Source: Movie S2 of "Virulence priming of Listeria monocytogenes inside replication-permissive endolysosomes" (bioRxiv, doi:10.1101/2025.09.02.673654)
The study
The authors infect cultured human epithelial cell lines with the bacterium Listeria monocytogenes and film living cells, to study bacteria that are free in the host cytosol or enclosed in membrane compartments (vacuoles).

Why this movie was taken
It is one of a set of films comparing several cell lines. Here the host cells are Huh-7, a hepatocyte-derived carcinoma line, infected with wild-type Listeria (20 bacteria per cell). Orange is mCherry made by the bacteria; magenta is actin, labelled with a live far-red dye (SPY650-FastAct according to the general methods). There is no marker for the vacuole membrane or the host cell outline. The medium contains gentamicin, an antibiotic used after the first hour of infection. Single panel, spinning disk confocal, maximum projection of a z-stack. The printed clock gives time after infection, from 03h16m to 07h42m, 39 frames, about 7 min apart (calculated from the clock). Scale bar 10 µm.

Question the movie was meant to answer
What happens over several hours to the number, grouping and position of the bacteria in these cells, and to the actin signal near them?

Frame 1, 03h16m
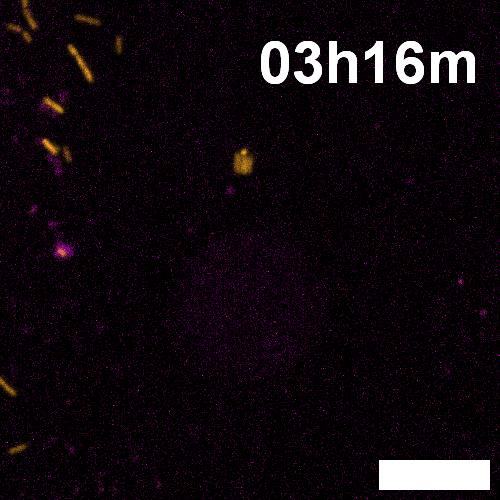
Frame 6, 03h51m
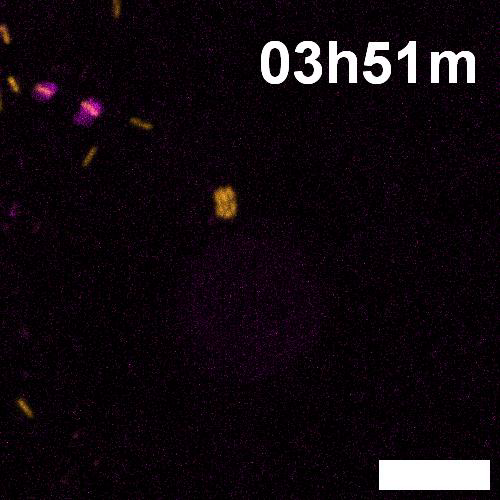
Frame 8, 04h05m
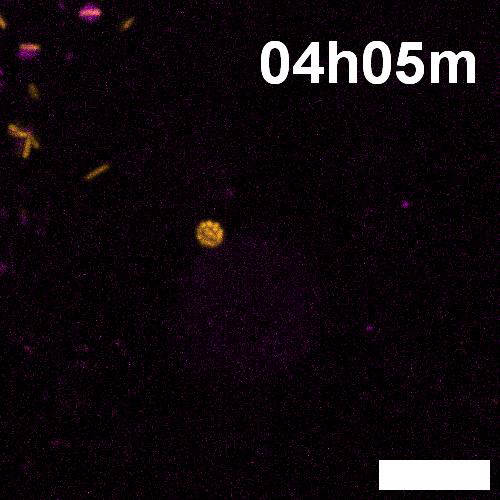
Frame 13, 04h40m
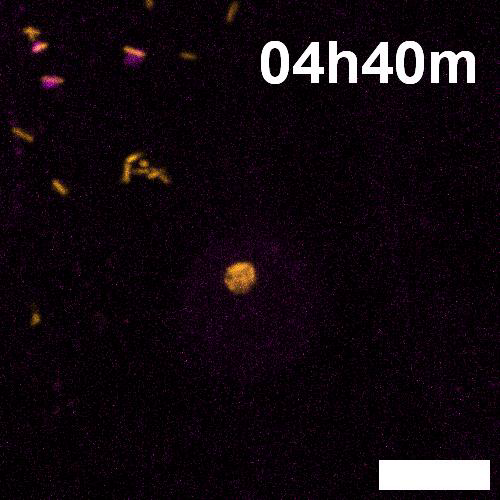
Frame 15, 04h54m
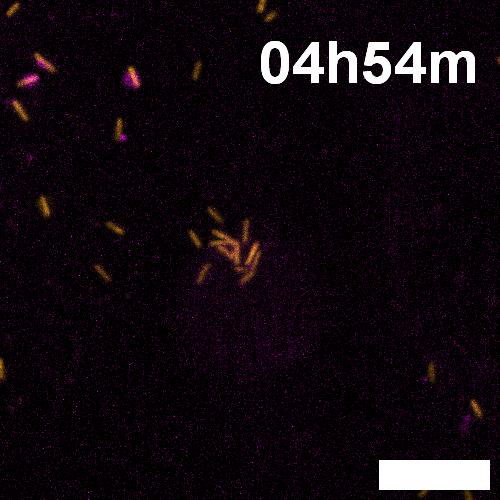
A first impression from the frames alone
A non-motile, actin-free packed group multiplies, then opens all at once into about a dozen separate rods. Frames: one tight body stays closed for about 90 min, widens to about 3 µm with total mCherry up nearly threefold (earlier note), has no actin coat, and is a fan of about a dozen rods within one 7-min interval. Knowledge: cytosolic Listeria normally disperse singly or recruit actin, and long-lived replicative vacuoles are described in epithelial cells. Inference: a replicative vacuole served as a second growth niche in a hepatocyte-like line and seeded the cytosol in one burst. Division cannot create that many rods in 7 min.

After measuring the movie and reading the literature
Listeria multiply inside a vacuole, then burst out
In one liver-derived cell, a tight ball of Listeria grows for about 90 minutes without an actin coat and then opens within seven minutes into about a dozen rods, which is the growing vacuole (eSLAP) that the source paper made this film to show.

What cannot be tested comes first: this film has no vacuole membrane or cytosol-exposure marker, so the membrane around this one cluster and the cause of its opening are inferred.

What is seen is clear, in one event. From 03h16m to 04h47m a compact group of bacteria stays closed in 14 of 14 frames, widens from 2.0 to 3.0 µm and gains 2.9-fold in mCherry, an apparent doubling of about 73 min. Seven minutes later it is gone and about a dozen rods lie at its place. Division cannot make a dozen rods in that time, so they were already inside. None of 14 radial profiles shows an actin rim, while the same measure finds bright actin elsewhere. One word of the first reading needs correction: the group is not still, it shifts by up to 5 µm per frame.

The inference of a replicative vacuole that bursts is right. Five of five other movies opened show compact groups that open. In LoVo, galectins sit on the vacuole and rise at rupture, electron microscopy shows a single membrane with gaps, and a cytosolic probe labels the bacteria only at opening. In fixed Huh-7 cells a matching cluster carries LC3 and LAMP1.

It is not new. The movie's own caption calls it an eSLAP, and Fig S1B prints this very event at 03h16m, 04h47m and 04h54m. The text names Huh-7 as permissive. The same group described growth and rupture of these vacuoles in LoVo in 2020 (PMC7580998). The late vacuoles known from Huh7 are a different state, seen after days and with little or no growth (PMC5708623). The checks the first reader proposed are largely done, mostly in LoVo.

One small lead remains. Bacteria leaving eSLAPs in LoVo recruit actin with a median of 10 min. Around this Huh-7 burst no object within 14 µm was actin-positive through 28 min; the first appears at 35 min, while 3-5 objects farther away were positive throughout. A similar measure does detect actin after opening in LoVo (6 to 11 of 16 objects), and HCT 116 shows a delay at a stricter threshold. Against it stand one Huh-7 event, untracked rods, different display scaling, and the actin-free subset the authors report. Tracking released rods in Huh-7 with the EYFP-CBD500 probe would decide.

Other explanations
(1) Cytosolic microcolony held together without a membrane. Against: round closed outline, simultaneous opening, LAMP1/LC3 around a matching cluster in fixed Huh-7, probe exclusion in LoVo. Not excluded in this film by any direct marker. About 0.02.
(2) Secondary vacuole after cell-to-cell spread instead of an entry vacuole. The film starts at 03h16m, so origin is unseen; the authors cite earlier evidence for a primary origin. Changes origin, not the burst. About 0.05, overlapping the main reading.
(3) Late persistence vacuole (LisCV). Against: seen after days, after spread, slow or no growth. Below 0.01.
(4) Projection or focus artefact. Against: steady growth over 14 frames and lasting dispersal. Below 0.01.

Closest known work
PMC7580998 (opened, keyword passages): nearest paper. Named eSLAPs in 2020; in LoVo bacteria multiply in long-term vacuoles (doubling 102 ± 36 min), which then rupture and disperse them; growth also seen in Caco-2. Same phenomenon, different cell line. Nothing of the main claim is left as new, since the preprint reports Huh-7.
PMC5708623 (opened, keyword passages): LisCVs in hepatocytes including Huh7 and in trophoblasts; LAMP1-positive at 72 h, after spread, slow or non-replicating. Same host line, different late compartment.
PMC8746789 (search abstract only): spacious replication vacuoles in macrophages under PrfA inhibition.
PMC5962784 (search abstract only): review of cytosolic and vacuolar Listeria.

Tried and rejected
Actin coat by radial profile: none. Repeated frames: none. Conservation of orange signal at opening in a fixed window: unusable, other bacteria enter. Automatic rod count: under-counts crossed rods. My earlier statement of 'no actin for 63 min' holds only within 8 µm; widening to 14 µm gives the first positives at 35 min, so it is narrowed. S4 actin test: 1 positive in 12 frames, uninformative. S14 unmixing: 1 of 2 objects passes 30 in frame 54 before visible dispersal, so that control is approximate.

